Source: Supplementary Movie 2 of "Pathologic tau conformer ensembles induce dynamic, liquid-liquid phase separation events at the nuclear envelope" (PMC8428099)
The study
The authors take brain fractions from aged transgenic mice carrying human tau with the P301L mutation, add them to human reporter cells that make fluorescent tau, and follow the tau and the health of the cells.

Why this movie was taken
It is part of the basic live-imaging description of the reporter cells after treatment. The cells are a HEK293-derived line (Flp-In T-REx-293) with doxycycline-inducible GFP fused to full-length human 0N4R tau carrying P301L. They received an S1 brain fraction containing pathogenic tau from aged TgTauP301L mice with neurological signs; a companion movie shows cells given brain fraction from aged non-transgenic mice. Single greyscale panel, which should be the GFP-tau signal (brighter means more GFP-tau); no other marker is mentioned. Confocal imaging at 37 °C; the methods give 6 days after treatment as the start of live imaging. Whether this is one focal plane or a projection is not stated. One frame every 10 min, 75 frames; printed clock (h:min) from 00:00 to 12:20. Scale bar 10 µm.

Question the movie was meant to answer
How is GFP-tau distributed in living cells given this brain material, and does its distribution, or the cells themselves, change over about 12 hours?

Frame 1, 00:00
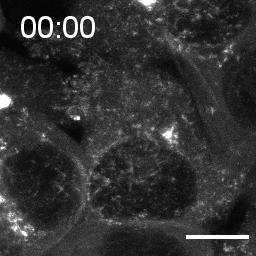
These HEK293-derived cells make GFP-tagged 0N4R tau, a microtubule-binding protein that normally spreads through the cytoplasm and along microtubules and is largely kept out of the nucleus. The P301L change lies in the microtubule-binding repeats; in other work it weakens microtubule binding and makes tau easier to convert into β-sheet-rich assemblies. Misfolded tau in the mouse brain fraction could therefore act as a template, recruiting the cells' own GFP-tau. The movie asks whether such assemblies exist, and whether they or the cells change over hours.

By this point, probably six days after treatment, tau is already unevenly distributed. Several cells carry many small puncta and short threads, and at least four hold larger clusters: the central and lower-left cells beside their nuclei, and two cells cut by the edges of the field. The central one is a compact, branched mass about 2 µm across. A place beside the nucleus would suit collection near the centrosome, as in an aggresome, but no marker tests this. Fine threads also cross two large, dark nuclear areas, inside the nuclei or in cytoplasm above or below. The cell at the lower edge keeps smooth, diffuse tau, so cells differ in state. In the companion movie with non-transgenic fraction, the same tau stays smooth or on fine filaments, without lasting deposits. Clusters therefore go with the pathogenic fraction, in one field each, but whether they are seeded aggregates or tau in vesicles is not shown.

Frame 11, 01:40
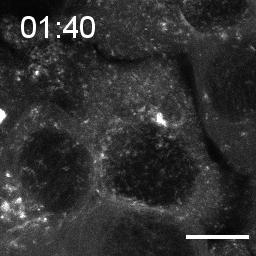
The central cell keeps one large tau assembly for the whole 100 minutes, while the fine tau around it keeps rearranging. The mass beside its nucleus loses its branched outline within about 20 minutes and then stays compact, about 2 µm across, holding its place at the nuclear edge as the cell shifts. This persistence favours a stable, cohesive assembly, probably tethered near the nucleus, over passing vesicles or tau on short-lived microtubules. It shows no clear growth, so recruitment of new tau may be slow or balanced by loss; changing focus limits that comparison.

The lower-left cell also keeps its perinuclear deposits, now spread as more separate clumps. Smaller puncta change too much between frames to follow individually. Long, fine striations intermittently crossing its nuclear area look more like microtubule-bound tau in cytoplasm above or below than intranuclear tau.

The cells remain intact but shift against one another, and gaps open around the central cell, consistent with ordinary motility or mild retraction.

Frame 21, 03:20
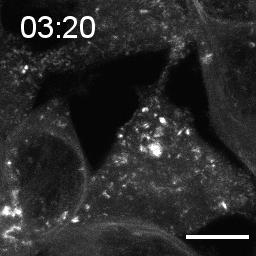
The central cell changes state in two quick steps. By 03:10 it has pulled away from its neighbours, opening a wide gap, yet it still has a clear nucleus, fine-grained cytoplasmic tau and one compact perinuclear deposit. Ten minutes later its dark nuclear area has gone, tau there having more than doubled to match the cytoplasm, and many coarse puncta surround the persisting large deposit. Its outline has shrunk by about a quarter since 03:00, leaving a thin strand attached to the cell above.

Entry into mitosis is the best explanation: nuclear envelope breakdown would let tau into the nuclear space, and interphase microtubules would disassemble. In the companion movie with non-transgenic fraction, a cell going into division lets tau fill its nucleus just as abruptly, but its tau stays smooth. The coarse puncta are therefore not a normal feature of dividing reporter cells. Early death or injury is the main alternative; a focus change as the cell thickens could also hide the nucleus.

The puncta probably come from clustering of small assemblies already present, though quick new assembly is possible: the brightest deposits go from about 3% to 7% of the cell's in-plane signal. The lower-left cell keeps its nucleus and deposits, so carrying large deposits does not by itself trigger this change.

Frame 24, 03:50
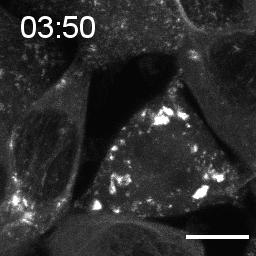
The central cell is sorting its tau. Within 30 minutes the many coarse puncta give way to fewer, larger deposits ringing a smooth, nearly puncta-free centre about 10 µm across. Neighbouring clumps near the apex draw together into an irregular mass about 3 µm wide, while another deposit consolidates at the opposite side. Such speed favours gathering of existing aggregates over growth by templating alone, although new assembly, or aggregates moving into focus, could add to it.

The large deposit moves several micrometres outward, so its earlier perinuclear tether has loosened. The centre holds diffuse tau and lacks the sharp, dark outline of neighbouring nuclei. This fits early mitosis, in which a forming spindle often excludes bulky material in other cells, but no spindle or chromosomes are distinguishable and the cell has not rounded. A blurred intact nucleus remains possible.

The cell separates further from its lower-left neighbour, yet shows no blebbing or fragmentation, which weakens the death explanation. That neighbour keeps its deposits and fine striations.

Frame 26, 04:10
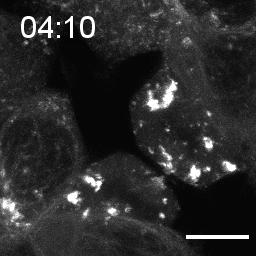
The central cell divides, so the changes from 03:20 were mitosis, and the smooth centre was probably the spindle region. By 04:00 a cleft has split its body into two daughters that meet only at a narrow neck, so furrowing took no more than about 10 minutes, fitting an actomyosin ring. From loss of the nucleus to the cleft took about 40 minutes. The dividing cell in the companion movie takes the same time, so this tau load caused no obvious delay, with one cell in each. At 04:10 a fuzzy tau patch at the lower daughter's edge facing its sister could be tau on early midbody microtubules, which the companion's daughters also show at this stage; whether abscission is complete cannot be told.

Both daughters inherit large tau deposits, so these assemblies survive mitosis and did not block furrowing. The share looks unequal: the upper daughter holds a horseshoe-shaped mass about 4–5 µm across plus several clumps, the lower a few smaller ones, with less than half the bright area in this plane. This suggests passive partitioning by position. It differs from the polyglutamine aggresomes of other HEK293 cells, where one daughter receives the aggregate (PMC1750924). Dim central areas may be chromatin or reforming nuclei, still without clear outlines.

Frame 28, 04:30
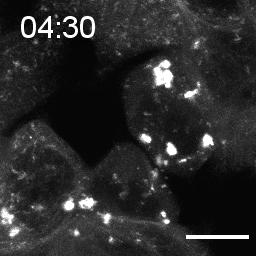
The two daughters are returning to interphase while packing their inherited tau more tightly. In the upper daughter a smooth, tau-poor area about 10 µm across becomes clear by 04:20 and persists, probably the reforming nucleus again keeping tau out; the lower daughter's is still vague. The upper daughter also spreads into the gap toward the cell above, consistent with renewed adhesion.

Its horseshoe of tau becomes a rod about 6 µm long at 04:20, then a lobed clump roughly 3 by 4 µm, while scattered puncta give way to a few compact deposits around the nuclear area. This suggests a deformable cluster of smaller aggregates, perhaps pulled together by motors on regrowing microtubules, though rotation or focus could contribute. With several deposits still apart, collection at a single centrosomal aggresome is not yet supported.

Tau at the sister boundary is now a set of irregular patches and puncta. In the companion movie, daughters of this age carry two sharp, bright tau bars flanking the midbody. Here midbody tau is possible but cannot be told from small aggregates, and abscission remains unresolved. The lower-left neighbour shifts several micrometres, keeping its deposits.

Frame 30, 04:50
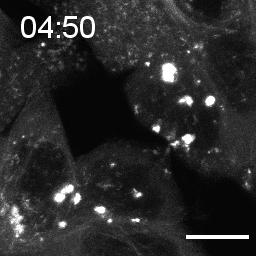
Both daughters are spreading back into interphase shape, and both keep condensing their tau. The upper daughter's margin closes most of the gap to the cell above, while the lower daughter flattens from a dome into a broad, low cell with a vague tau-poor area, probably its reforming nucleus. As they spread, the sisters draw apart except at one narrow contact, where only small puncta remain. No paired midbody bars like those in the companion movie are seen, so whether a bridge persists is unclear.

The upper daughter's lobed mass loses its gaps and rounds to about 2.5 by 3 µm, more consistent with tighter packing of existing aggregates than with growth, though rotation or focus could contribute. Another deposit apparently travels about 6 µm along the cell's far side and rounds up, so deposits remain mobile, perhaps through motors or cell reshaping. They still do not converge on one site.

Two deposits that the lower daughter carried through division join by 04:40 into a body about 4 µm long at its border with the lower-left cell, with a smaller clump left beside it. Joining within 10 minutes again favours clustering over growth. They overlap the neighbour's edge here, so ownership rests on tracing them back to the division. The lower-left cell extends into the gap beside it.

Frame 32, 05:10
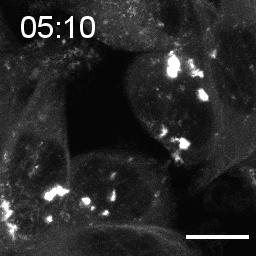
The upper daughter is rebuilding its interphase layout, and its tau is being left at the cell's edges. By 05:00 a clear, tau-poor area occupies much of its interior, probably the reforming nucleus. The deposit that lay near the cell centre moves about 3–4 µm to join another along the far side, then loosens into an irregular cluster by 05:10. Nuclear expansion could push such bulky deposits outward, though motors or a focus change could contribute. They now form groups near the apex and at the end facing the sister, which weakens the idea of one aggresome.

The largest mass lengthens to about 2 by 4 µm, so the earlier rounding was not steady compaction; reshaping or rotation fits better. The lower daughter's joined deposit takes in the small clump beside it by 05:00 and stays a band about 4 µm long at the lower-left cell's edge, as loosely clustered aggregates would.

Small puncta also stand in a row across the lower daughter's still vague nuclear area. They could have been caught there as the nucleus reformed, or lie in cytoplasm or a fold just above or below it. Puncta remain at the narrow sister contact, leaving abscission unresolved. Both daughters remain intact.

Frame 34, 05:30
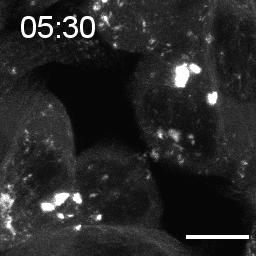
The lower daughter is collecting its inherited tau on the side away from its sister. The band at its border with the lower-left cell lengthens to about 5 µm and looks lobed, while a compact deposit beside it shifts only about 1.5 µm closer and has not yet joined. The row of puncta across its nuclear area thins out by 05:30. Motor transport, nuclear growth or the cell's own narrowing could drive this. The deposits overlap the lower-left cell's edge, but traced back they are the daughter's own, and no transfer is visible.

In the upper daughter, the loose apical cluster rounds up by 05:20 and then nearly touches the largest mass, while the group facing the sister becomes dimmer, scattered puncta. Aggregates gather and loosen within one cell, though the dimming could be a focus change.

The lower-left cell pulls its upper end away from its neighbour after 05:20, forming a smooth dome. The cell above gains many coarse puncta by 05:20 as its fine-grained signal dims, with no tau-poor nucleus visible. This repeats the first divider's switch at 03:20 while cells around it stay in focus, so mitotic entry is a good guess, though a local shift in focal plane remains possible.

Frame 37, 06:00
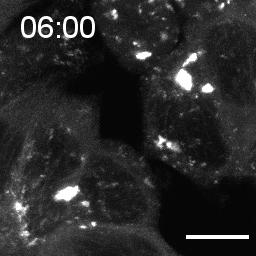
The lower daughter completes its return to interphase layout as its inherited tau gathers into one mass. The band takes in the neighbouring deposit by 05:40 and becomes a smooth rod about 4–4.5 µm long, which then thickens slightly while a tau-poor oval, probably the reformed nucleus, becomes clear beside it. Merging within 10 minutes favours clustering of existing aggregates over templated growth, and the joined area does not exceed the sum of its parts. Traced back to the division, this mass is the daughter's own, although it still overlaps the lower-left cell's edge.

In the upper daughter, the largest deposit stays compact, but its small neighbour moves off and by 06:00 is drawn into a tapered strand about 4 µm long. Motor pulling along microtubules could stretch it, though rotation is possible. Puncta facing the sister regather.

The cell above rounds, and its coarse puncta give way partly to a compact deposit at its lower edge. A smooth centre as bright as its cytoplasm lasts to 05:50, as in the first divider's mitosis; by 06:00 that centre starts to darken and a gap opens along the cell's flank. Mitosis is now likely, but no furrow is seen.

The lower-left cell spreads about 4–5 µm into the gap, reversing its retraction.

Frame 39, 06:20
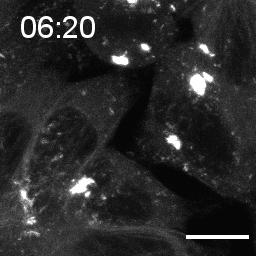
The cell above is now probably leaving mitosis. By 06:10 it is round, with coarse tau deposits around a smooth centre; by 06:20 they lie mainly at its upper and lower edges. The centre holds only about two-thirds of the surrounding tau and widens. The first divider's centre at 03:50 was as bright as its cytoplasm, and only after division did a tau-poor area like this appear, so a reforming nucleus fits better than a spindle. Some 40–50 minutes have passed since its coarse puncta appeared, the time the first cell needed to divide. Massed chromosomes could also exclude tau, and no furrow is visible; a sister could lie outside the view.

Both daughters keep gathering tau, but at separate sites. In the upper one, a satellite deposit closes a gap of 2–3 µm until it abuts the largest mass, while the ragged group facing the sister condenses stepwise into a compact body 2–3 µm long. Transport and clustering of existing aggregates fit this better than growth, though rotation could contribute. The tapered strand has shortened and separated from the largest mass. The lower daughter's rod becomes a hooked, lobed mass, now clearly on its own side of the border with the lower-left cell.

The lower-left cell and lower daughter spread, narrowing the gaps, so carrying aggregates does not stop re-spreading.

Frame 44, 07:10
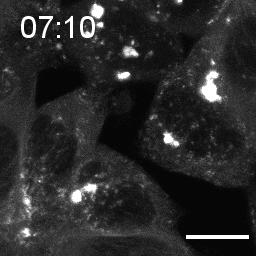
The upper daughter continues to gather its inherited tau while its neighbours change shape. Its largest deposit takes in the abutting satellite by 06:30. The tapered strand then draws in, and by 07:00 it forms a chain continuous with the mass, now about 3 by 5 µm. This growth comes largely from joining visible aggregates; templated recruitment may add to it, but more slowly. The group facing the sister stays separate, so the cell keeps two collection sites. In the lower daughter the single mass opens into two linked lobes, more evidence of loosely bound clusters.

The cell above loses its round outline by 06:40–06:50, its interior stays tau-poor, and its deposits move inward from its lower edge. This fits respreading after mitosis, but no furrow was seen and part of the cell is out of view, so division remains unconfirmed.

The lower-left cell snaps its upper end back into a smooth dome between 06:30 and 06:40, then re-extends by 07:10, suggesting repeated adhesion loss and recovery rather than injury. Open space now separates the sisters, which suggests abscission is complete, but tau never clearly marked a midbody between them, so its timing cannot be read.

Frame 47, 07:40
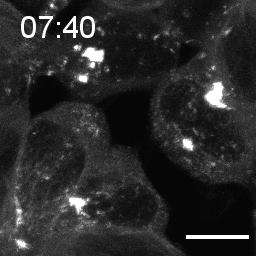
The cell above is now gathering its tau much as the upper daughter did after dividing. Its uppermost large deposit travels about 7 µm and meets a second by 07:30. By 07:40 they form one body about 3 µm across, while a third deposit follows but stays separate. A broad, tau-poor area beside them, probably a nucleus, and a smooth spreading margin support a return to interphase, although division remains unseen. Convergence this fast and directional fits motor-driven collection on microtubules better than templated growth, though cell reshaping could contribute.

Both daughters pack their tau again. The lower one's two lobes rejoin by 07:30, and the upper one's chain shortens into a wedge with a fine tail. The upper daughter's smaller deposit moves inward about 3 µm, yet its two sites remain apart.

The lower-left cell reaches toward the cell above until 07:30, then retracts into a dome, repeating its earlier cycle without blebbing or fragmentation.

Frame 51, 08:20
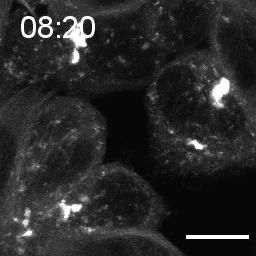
The cell above is drawing its tau into one chain-like assembly. The third deposit, still separate at 07:50, becomes linked by small puncta at 08:00, and by 08:20 it meets the main mass at a narrow neck. The group also shifts about 2–3 µm away from the cell's lower margin, consistent with motor-driven gathering or a moving cell centre. The retained neck suggests that the aggregates adhere without fusing like liquid droplets.

In the lower daughter, the packed mass loosens by 07:50 and becomes a branched pair of lobes, again reversing compaction. The upper daughter's wedge loses its fine tail and its smaller deposit elongates, but the two sites stay apart and the nuclear area remains tau-poor.

The lower-left cell extends a pointed protrusion almost to the upper daughter by 08:00, then withdraws into a dome by 08:20. A neighbour with smooth, diffuse tau spreads into the small gap below the cell above. Shape changes continue in cells with and without obvious large deposits, and none fragments.

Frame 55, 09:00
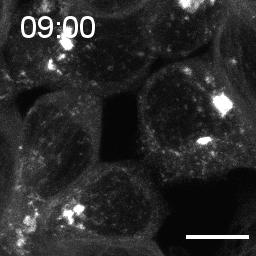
The upper daughter is drawing its two tau collections closer together as it settles into interphase. The smaller deposit packs from a ragged strip into a smooth oval about 2 µm long by 08:50, and the largest mass, uneven until then, pulls in its lower tail by 09:00. The distance between them falls from about 9 to 6.5 µm. Both border the large tau-poor nuclear area, so transport toward a shared perinuclear site is plausible again, though nuclear rotation or reshaping could do the same.

Elsewhere clusters loosen. In the cell above, the chain breaks by 08:40 and its lower piece ends about 4 µm from the main mass as small fragments, so the earlier contact was only weak adhesion. The lower daughter's lobes separate by 08:30, then partly regroup beside a now clear, round nucleus.

Another large tau mass, about 4 µm wide, enters from beyond the upper edge by 08:40; arrival, not new assembly, is likelier. The lower-left cell re-extends to the cell above, and no cell fragments.

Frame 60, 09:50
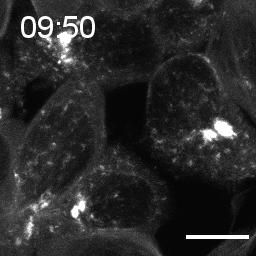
The upper daughter brings its two tau collections together on one side of its nuclear area. Their centre-to-centre spacing falls from about 6.5 to 2.5 µm, and by 09:50 they nearly touch. The smaller deposit closes much of the gap by 09:20; the larger then elongates and moves toward it, fastest after 09:40. Meanwhile the tau-poor area, probably the nucleus, shifts toward the opposite end, leaving granular cytoplasm around the deposits. This strengthens the case for one juxtanuclear collection site, probably through dynein-driven transport toward the centrosome, although nuclear movement could push the deposits together. The remaining notch shows they have not fused.

The cell above regathers its fragments into a chain by 09:20, which becomes looser again by 09:50. The lower daughter's lobes pack together by 09:30 and then separate, again indicating reversible clustering. The lower-left cell's clumps draw into strands several micrometres long, perhaps along microtubules. The mass at the upper edge largely disappears by 09:10, more likely by leaving view or focus than by dissolving. The cells remain intact.

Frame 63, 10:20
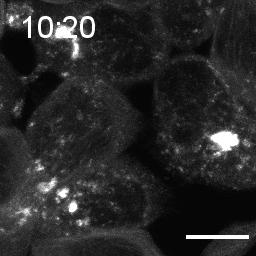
The upper daughter completes the gathering of its two inherited tau collections. They touch by 10:00 with a notch still between them, lose the notch by 10:10, and remain one mass about 3 by 4 µm at 10:20, beside the tau-poor area that is probably the nucleus. The final joining takes 10–20 minutes, so this large body is built mainly by collecting existing aggregates, which further supports an aggresome-like juxtanuclear site. Signal saturation could hide a remaining boundary, so true fusion is not shown.

The lower daughter does the opposite. Its paired lobes pack together at 10:00, split by 10:10, and end as separate deposits nearly 3 µm apart, with smaller clusters nearby. The sisters therefore handle their tau differently, perhaps because cohesion or motor forces differ.

In the cell above, the chain's lower part condenses into a rod about 3 µm long. The lower-left cell spreads about 5 µm into the gap toward the upper daughter, fastest after 10:10, so aggregate-bearing cells remain motile and intact.

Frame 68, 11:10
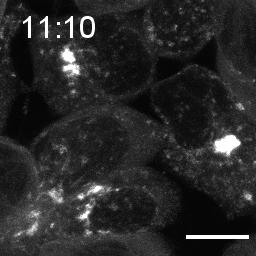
The lower daughter rearranges its tau around its nucleus, while the upper daughter keeps its gathered mass intact. In the lower daughter, the rounded deposits stretch into short rods by 10:50, and by 11:10 form strands 3–6 µm long that curve along the edge of a sharply tau-poor nucleus. Aggregates pulled along microtubules or squeezed against the nuclear envelope could produce this; with no marker, neither is shown. The upper daughter's mass stays about 3 by 4 µm for the whole 50 minutes, supporting a cohesive aggregate, while its margin spreads roughly 4–5 µm into the free space below.

The cell above draws its rod into the main mass by 10:50, then the cluster separates into two closely apposed pieces, more evidence of adhesion without fusion. It also spreads downward as the lower-left cell retracts its upper end into a dome.

A neighbour at the upper edge shows more coarse puncta at 11:00–11:10, some across its nuclear area. The tau level between them stays as low as before, unlike the abrupt filling of the nuclear space at 03:20, so mitotic entry is unlikely. Puncta in cytoplasm just above or below the nucleus, brought into focus, fit better.

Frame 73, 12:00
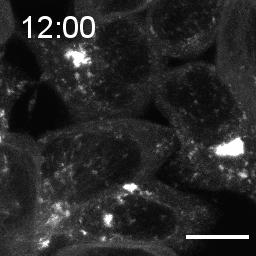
The lower daughter repacks its tau strands into two compact bodies that separate as the cell spreads. The lower strand condenses by 11:20 and the upper one more gradually, mostly after 11:40. Their spacing then reaches about 6 µm, one at the nuclear edge and one overlapping the nuclear outline, probably above or below the nucleus or in a fold. The strands were therefore reversible arrangements of loosely joined aggregates. The cell and nucleus advance several micrometres into free space, so nuclear movement could help separate the bodies.

The upper daughter withdraws its lower margin 4–5 µm, and a small outlying deposit comes from about 9 µm to about 3 µm from its persistent mass by 11:40–11:50. It does not join, and by 12:00 it lies nearly 5 µm away again. Retraction or inward transport could explain the approach; the rebound suggests nothing yet holds it at the collection site.

The cell above rejoins its two pieces by 11:20, then loosens them into a lobed cluster.

The upper-edge neighbour shows fewer coarse puncta from 11:20 and keeps a tau-poor nuclear area, consistent with unbroken interphase. No cell fragments.

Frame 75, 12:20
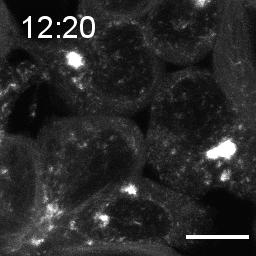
The upper daughter keeps its tau gathered beside the nucleus while spreading into space its neighbour gives up. The lower-left cell rounds off and withdraws about 5 µm, and the upper daughter's granular cytoplasm fills that side. Its main mass persists; the outlying deposit stretches into a rod by 12:10, then compacts about 4 µm away without joining, so collection is incomplete.

The cell above pulls its lobed cluster into a smooth body about 2.5–3 µm across, suggesting tighter packing rather than growth, though rotation could contribute. The lower daughter's two bodies stay about 6 µm apart. One now lies just outside the sharply tau-poor nucleus, favouring a cytoplasmic position. A large deposit enters view in the upper-edge cell.

Over 12 hours, large tau assemblies persist through mitosis while reshaping, joining and loosening, without visible cell death. Clustering explains most enlargement; templating from the mouse tau fits but is untested here.

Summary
GFP-tau in these cells is divided among diffuse cytoplasmic protein, fine puncta and threads, and large deposits, and is mostly kept out of nuclei. From 00:00 to 03:00 the central cell keeps one compact perinuclear deposit amid changing fine tau. It retracts by 03:10 with its nucleus intact; by 03:20 tau fills the nuclear space and coarse puncta appear. By 03:50 fewer, larger deposits ring a smooth centre, probably the spindle region. It divides by 04:00, and both daughters inherit deposits. They respread from 04:30, with tau-poor nuclei re-forming. The upper daughter then gathers its tau stepwise, joining its two main collections beside the nucleus by 10:00–10:20, and keeps that mass to 12:20. The lower daughter's deposits join into one body by 05:40, then open, split, stretch into strands by 11:10 and repack into two bodies. The cell above coarsens its tau at 05:20 and regains a tau-poor centre by 06:10, probably passing through mitosis, though its division is not seen. Loosely adhering aggregates moved by motors and cell reshaping probably explain most of this. The cells stay motile, and none fragments.

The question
The movie answers much of it. GFP-tau is uneven: fine puncta and threads, large deposits in at least four cells, smooth tau in others (00:00). In the companion movie with non-transgenic fraction, the same tau stays smooth or filamentous without lasting deposits, so the deposits go with the pathogenic fraction, in one field each. Distribution changes strongly: coarse puncta at 03:20, consolidated deposits at 03:50–04:30, and gathering at 09:00–10:20. Large assemblies persist to 12:20. Cells divide, retract and respread; no death is visible, though few cells are followed and late toxicity is untested. The first division takes about 40 minutes from loss of the nucleus to furrow, as in the companion. Later enlargement comes mainly from existing deposits joining; templated growth is not shown, nor that the deposits are amyloid. Focus changes and saturation prevent measuring total aggregated tau.

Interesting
1. Fine tau coarsens at mitotic entry: between 03:10 and 03:50 the brightest deposits rise from about 3% to 20% of the central cell's in-plane signal, while that total changes little. A second cell probably does the same from 05:20, and the companion's dividing cell stays smooth. Mitotic loss of interphase microtubules, or mitotic tau phosphorylation, seen in other cells (PMC12562719), might promote clustering of tau already altered. Net new aggregation is uncertain. Z-stacks through many divisions, with DNA and microtubule markers and unsaturated exposure, would test it.

2. The sisters inherit apparently unequal deposits, roughly 16 against 7 µm² in this plane at 04:10, and later handle them differently. Position-based partitioning could create cells with different aggregate loads. Both daughters receive deposits, unlike polyglutamine aggresomes that pass to one daughter (PMC1750924). Confidence is low to moderate, from one pair in uncertain depth. Whole-cell volumes and lineage tracking would measure the inequality and its effect on growth.

3. Deposits join, yet often separate again along retained notches (08:00–08:40, 10:00–11:10), suggesting adhesion without fusion. Reversibility is fairly convincing; motor involvement is a guess. Super-resolution imaging and FRAP could test internal structure and exchange; dynein inhibition or nocodazole, with centrosome and vimentin markers, could test aggresome-like gathering.

